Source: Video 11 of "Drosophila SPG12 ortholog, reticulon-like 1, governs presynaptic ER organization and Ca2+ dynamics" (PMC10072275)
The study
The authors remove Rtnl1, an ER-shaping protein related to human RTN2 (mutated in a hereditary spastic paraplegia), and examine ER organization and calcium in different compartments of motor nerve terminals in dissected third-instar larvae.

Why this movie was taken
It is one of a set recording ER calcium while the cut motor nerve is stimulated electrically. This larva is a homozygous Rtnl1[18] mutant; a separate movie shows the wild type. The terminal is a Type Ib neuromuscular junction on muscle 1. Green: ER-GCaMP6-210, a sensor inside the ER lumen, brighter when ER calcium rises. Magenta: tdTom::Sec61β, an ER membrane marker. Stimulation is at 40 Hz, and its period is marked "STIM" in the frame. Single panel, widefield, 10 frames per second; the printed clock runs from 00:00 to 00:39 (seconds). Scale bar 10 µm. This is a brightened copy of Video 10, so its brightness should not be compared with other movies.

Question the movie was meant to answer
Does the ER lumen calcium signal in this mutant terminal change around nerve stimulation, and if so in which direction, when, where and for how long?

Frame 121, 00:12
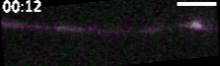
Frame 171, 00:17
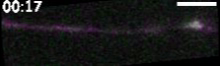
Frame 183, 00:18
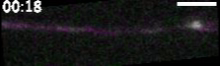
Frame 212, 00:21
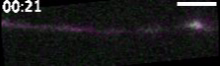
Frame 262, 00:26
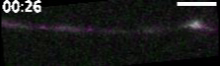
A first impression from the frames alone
The store returns to baseline without the large post-train filling seen in the wild-type companion. Seen in the frames and notes: after the train ER-GCaMP climbs back to its resting balance with Sec61β by about 00:15 in the swelling, and no large rise follows. The notes report rises of about 40% and later 70% in the wild-type companion. Established: SERCA loads residual calcium into the lumen after firing. Inference: missing filling is separate from the dip, and could come from less calcium entry, less effective SERCA uptake, a larger leak, or a sensor already near saturation. The stimulus-timed dip argues against complete failure to drive the axon, but partial failure is possible.

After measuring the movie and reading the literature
Mutant nerve ending barely refills its calcium store
After a two-second burst of nerve stimulation, the internal calcium store of this one mutant fly nerve ending dips and creeps back to about its resting level, with only a small late rise, instead of filling far above it as in the one matching wild-type recording; the paper itself reports this reduced uptake.

Limits first: this is one mutant Type Ib terminal against one wild-type terminal. Firing was not recorded in this larva, and neither the cause nor any link between dip and filling can be tested from the movies.

A tonic fly motor terminal normally uses a burst of firing to load its endoplasmic reticulum: calcium enters, pumps move it inward, and lumenal calcium stays high for tens of seconds. The question was whether this Rtnl1 mutant terminal skips that loading.

It largely does. In the swelling, ER-GCaMP falls 13% around the end of the 2 s train. Relative to Sec61beta it is within 3% of rest at about 15-16 s; raw green is slower, reaching rest after about 22-29 s. No large rise follows. A small late one does, in 3 of 3 regions: 3-9% in raw green, 7-14% in ratio, 9-13% with the paper's bleach correction. Filling is weak and late, not absent. Motion, focus and saturation do not explain it, and an added 20% rise was readily detected.

In the wild-type Type Ib movie, 4 of 4 regions rise, by 49-92%. Display exaggerates this: the clipped V10 copy turns the same 13% mutant dip into about 22%. A worst-case correction still leaves 33-63%. The Type Is pair agrees only loosely: the wild type fills strongly, but the mutant ends 6-14% up raw, 13-32% bleach-corrected, with saturated pixels.

The best explanation is reduced net ER uptake, probably because less calcium enters; the paper shows lower cytosolic peaks, rescued by STIM. That cause is inferred. Evoked acidification is known in these boutons and could deepen the dip, but should not by itself remove filling. The first reader's separation of dip from missing filling is unsupported: single mutant traces mostly show them together, although wild-type Type Is V7 dips and then fills.

The source already reports this: the text says uptake is lower, Fig. 7F tests it (18 and 17 larvae, p=0.011), and Figs. 7D and S11B show individual traces like this one. The mutant mean still rises about 0.23, and about 5 of 14 labelled mutant traces fill past the plot's +0.2 limit, so this movie is a low-end example. The same group's triple mutant lacking REEPs as well changed in the opposite direction, which is unexplained. What remains is whether mutant terminals fall into fillers and non-fillers; intermediate traces speak against a clean split, and the deposited data would decide. Interest is low.

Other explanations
1) Partial failure of nerve drive in this larva (12%). Test needed: muscle or cytosolic recording in the same larva; cannot be run from the movies. For: lower frequencies also give less filling (Fig. 7F). Against: dip timed to STIM in 3 of 3 regions; V6, another mutant larva, shows a large cytosolic rise in STIM (28 to 130 units), but its red also rises (about 41 to 105), so bleed-through or overlay spoils it as a clean check; group effect in Fig. 7F.
2) Acidification. Bouton pH falls about 0.1 unit with 80 Hz, 2 s trains and a cytosolic pH dye loses about 9-11% (PMC4282566, n=6); acid dims GCaMP (established knowledge). Chance that it is a main part of the dip: 20%; that it explains missing filling: 5%, since wild type should acidify too (inference). Needs a lumenal pH control; not available.
3) Sensor near saturation at rest (4%). Resting fluorescence is equal (Fig. 7B) and some mutants reach +0.4-0.5 (Fig. S11B). Needs ionomycin calibration; not available.
4) Motion, focus, bleaching or display artefact as the main cause (2%): tested; display clipping exaggerates the wild-type contrast and bleach correction enlarges the small mutant late rise.
5) Larva-to-larva variation: compatible with the main explanation; mutant traces run from below zero to above +0.8.
Percentages are rough and overlap.

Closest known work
PMC10072275 (source, opened) is the nearest: same genotype, sensor, muscle and frequency; reports and plots the reduced uptake. Nothing in the main finding is left as new.
PMC7438849 (Oliva 2020, opened): same sensor and Type Ib muscle-1 terminal; slow lumenal rise, with sharp dips in about 10% of nerves followed by return to baseline or a slow rise. Its Rtnl1 ReepA ReepB triple mutant had a LARGER lumenal response with normal cytosolic response, opposite in sign and evidence against a simple 'less reticulon, less uptake' rule.
PMC13317608 (Davi 2026, opened): RTN3a overexpression or mutant neuroserpin slows ER refill in human neurons; same theme, different perturbation and assay.
PMC4282566 (opened): evoked acidification in Drosophila boutons; basis of the pH rival.
PMC5576921 (not opened, abstract only): reticulon/REEP loss alters axonal ER.

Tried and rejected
Motion, focus, frame duplication and saturation in V11 as the cause. Low sensitivity (injection). Display clipping as the whole wild-type contrast: it inflates it but leaves +33 to +63%. Exponential fits of raw-green recovery were ill-constrained (one diverged) and are not used; ratio fits gave tau about 8-10 s. Two ROIs in a check (V9 distal, V7 proximal) had background boxes off the image and gave no values. V10 faint-arbor numbers are dominated by clipping and ignored. V6 as proof of firing: weakened by its red channel rising too.

